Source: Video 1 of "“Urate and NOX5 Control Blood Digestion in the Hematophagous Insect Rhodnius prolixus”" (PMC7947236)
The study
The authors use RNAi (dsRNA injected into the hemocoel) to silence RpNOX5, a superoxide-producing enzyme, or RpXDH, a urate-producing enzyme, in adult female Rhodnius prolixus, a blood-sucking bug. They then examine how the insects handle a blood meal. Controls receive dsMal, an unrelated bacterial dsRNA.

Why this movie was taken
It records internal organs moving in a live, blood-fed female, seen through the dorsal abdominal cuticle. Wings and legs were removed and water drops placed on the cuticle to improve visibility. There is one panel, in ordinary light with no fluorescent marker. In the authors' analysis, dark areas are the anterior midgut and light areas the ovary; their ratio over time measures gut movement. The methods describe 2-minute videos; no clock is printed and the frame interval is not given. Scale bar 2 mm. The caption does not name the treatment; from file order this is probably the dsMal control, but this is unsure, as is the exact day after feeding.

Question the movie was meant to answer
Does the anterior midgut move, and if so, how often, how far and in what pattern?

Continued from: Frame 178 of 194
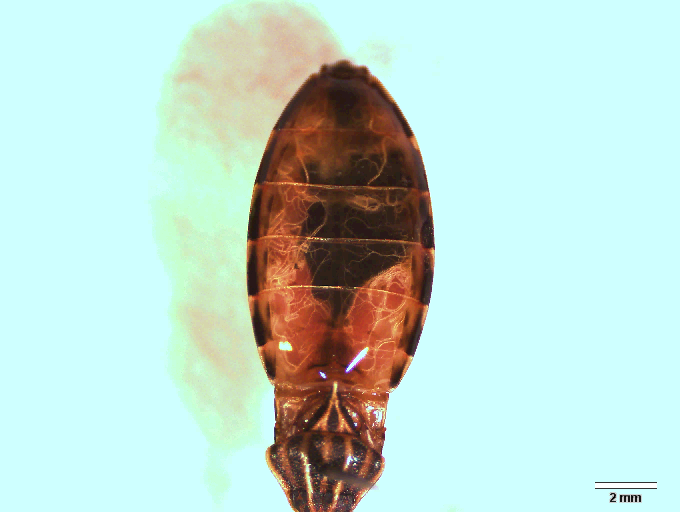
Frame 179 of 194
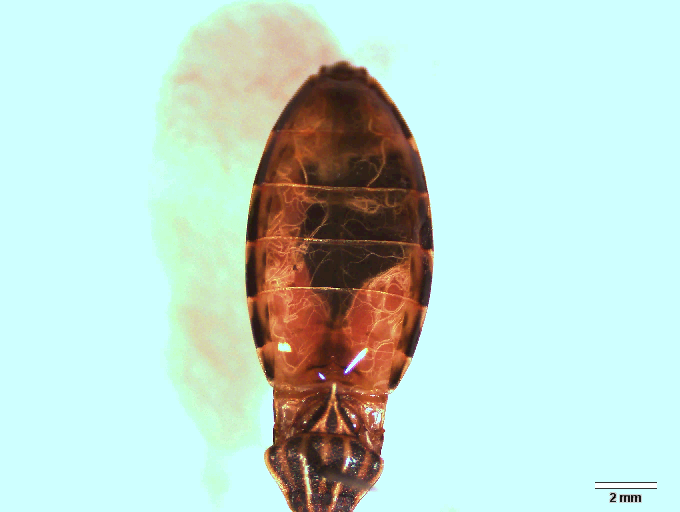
The anterior midgut's twelfth contraction wave is at its height in the tapered end. The dark bulge of gut against the front ovary on the loop's side is smaller and its border smoother because the wall has drawn in toward the midline, while the opposite border hardly moves; the visible dark area there has shrunk by roughly a fifth in two frames. This is the contracting phase, and it would press blood tailward into the wide part of the sac. An ovary sliding over the gut could mimic one frame of this, but the same narrowing has opened every earlier wave.

The tracheal loop, further tailward, keeps its arc because the ring has not reached it. The abdomen and thorax shift together by about 0.03 mm, too little to account for the change. At the rear, the headward end of the midline column has darkened again while the stretch nearer the tip stays light, as if a separate small contraction there were moving on toward the tip.

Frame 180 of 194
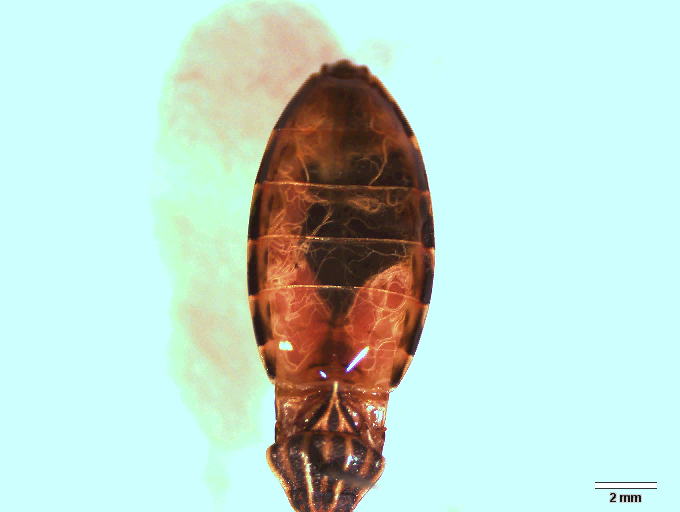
The anterior midgut's contraction wave moves tailward within a single frame, about 0.6 seconds if the clip lasts two minutes. The tapered gut between the front ovaries darkens and widens again as the ring leaves it, and the border a little further tailward is now drawn in instead. The fine trachea over that segment bends more sharply, as the wall beneath it shortens. Blood squeezed from the tapered end at frame 179 can evidently flow back behind the ring, so much of the effect is stirring.

The tracheal loop becomes a straighter, slanting strand with splayed side branches before the ring arrives. That swing follows the quick beat, and the dorsal vessel remains its likelier cause. The whole animal shifts slightly back, but a common shift could not move the gut borders relative to the segment lines. The dark column near the abdominal tip lightens further toward the tip than at frame 179, continuing the tailward pass of a separate contraction in the posterior midgut, hindgut or rectum.

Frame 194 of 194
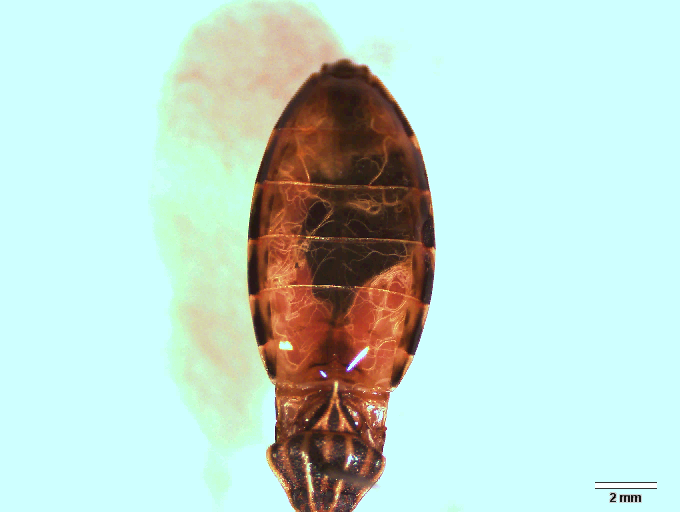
The anterior midgut carries its twelfth contraction wave tailward and begins a thirteenth as the movie ends. Both flanks of the broad part draw in at frames 181 to 183, and the tracheal loop tightens into a ring as the wave reaches it, at frames 185 to 187. From frame 189 lighter tissue on the same flank slides in over the rear gut and stays there. At frames 193 to 194 the tapered end narrows again. The loop's sharp swings at about frames 183, 187, 190 and 194 belong to the quick beat.

The dark column toward the abdominal tip stays dark through frame 187. It lightens at its headward end at frame 188 and nearer the tip at frames 190 to 191, and has recovered by frame 194. Across the movie these pulses keep no fixed relation to the wave or the beat, so a separate contraction of the posterior midgut, hindgut or rectum is likelier than sloshing.

The anterior midgut therefore shows true peristalsis: twelve complete waves, about 15 frames or nine seconds apart if the clip lasts two minutes, all running tailward. Each reopens behind itself, so stirring is clear, while any net transfer of blood is too small to establish here.

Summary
The anterior midgut stores the blood meal as a distensible sac. From other work, its epithelium moves water and salts into the hemolymph, and peristaltic waves run along it from front to rear while the dorsal vessel pumps hemolymph forward (PMC4405368). Times assume 194 frames span two minutes.

For the first 15 frames the gut borders are still. From frame 16 (10 s) the sac makes repeated peristaltic waves. Each starts as a narrowing, by about a quarter, of the tapered end between the front ovaries. It then draws in both flanks of the broad part three to four frames later and reaches the tracheal loop about seven frames after the start. Twelve complete waves begin near frames 17, 31, 45, 59, 75, 89, 103, 116, 133, 147, 162 and 179 (11 to 111 s), and another begins at the end. Each reopens behind itself, so blood is stirred and pressed tailward with much flowing back.

Two other rhythms overlap. Tracheae near the midline twitch about every 2.1 s, probably with the dorsal vessel. A dark column near the abdominal tip lightens 27 times in passes that run toward the tip, probably contractions of the posterior midgut, hindgut or rectum.

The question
Yes, the anterior midgut moves, in regular tailward peristaltic waves. They recur every 13 to 17 frames, mean 14.7, or about 9 s and 6.6 per minute; these rates depend on the assumed clip length. The ring travels at about 0.8 mm per second. Gut-ovary borders move inward by about 0.1 to 0.3 mm, which is a quarter of the width at the narrow end but under a tenth where the sac is broad. Indentation on both flanks, in sequence, with fixed segment borders, makes gut muscle a better explanation than a passive tug.

Net emptying is not established. The visible dark area at the front changes by about 2% overall, within its own fluctuation; a larger loss at the rear (about 8%) comes with tissue sliding over the gut. The two companion videos, of other females, also show tailward waves, but fewer (about six and four). With one animal each and uncertain treatments, this cannot show an effect of silencing.

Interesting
First, three rhythms seem independent. The tail-end pulses average 7 frames (4.4 s) but keep no fixed phase with the wave or the midline beat. The beat slows from about 31 to 27 per minute during the clip, below the 41 heartbeats per minute reported in living adult males (PMC3706402). Separate pacemakers are likely. I am confident of the different periods, less of the organs; frame sampling could also disguise a faster beat. Faster imaging with the dorsal vessel and hindgut recorded separately would test it.

Second, lighter tissue on one flank slides in over the rear gut at frames 36, 85, 144 and 189, then draws back over 10 to 15 frames where its end is seen. Three of these follow a wave by a few frames, but most waves bring none. The ovary or oviduct may contract, or blood may shift. My confidence in the cause is low. Imaging with the ovaries marked, or their muscle blocked, would help.

Third, the abdominal tip gradually extends by about 0.2 mm between frames 1 and 194, while the segment borders barely shift. Terminal segments may relax, or the rectum may fill with urine, though tilting is possible. My confidence is low. Side-view imaging with rectal volume measurements could decide.

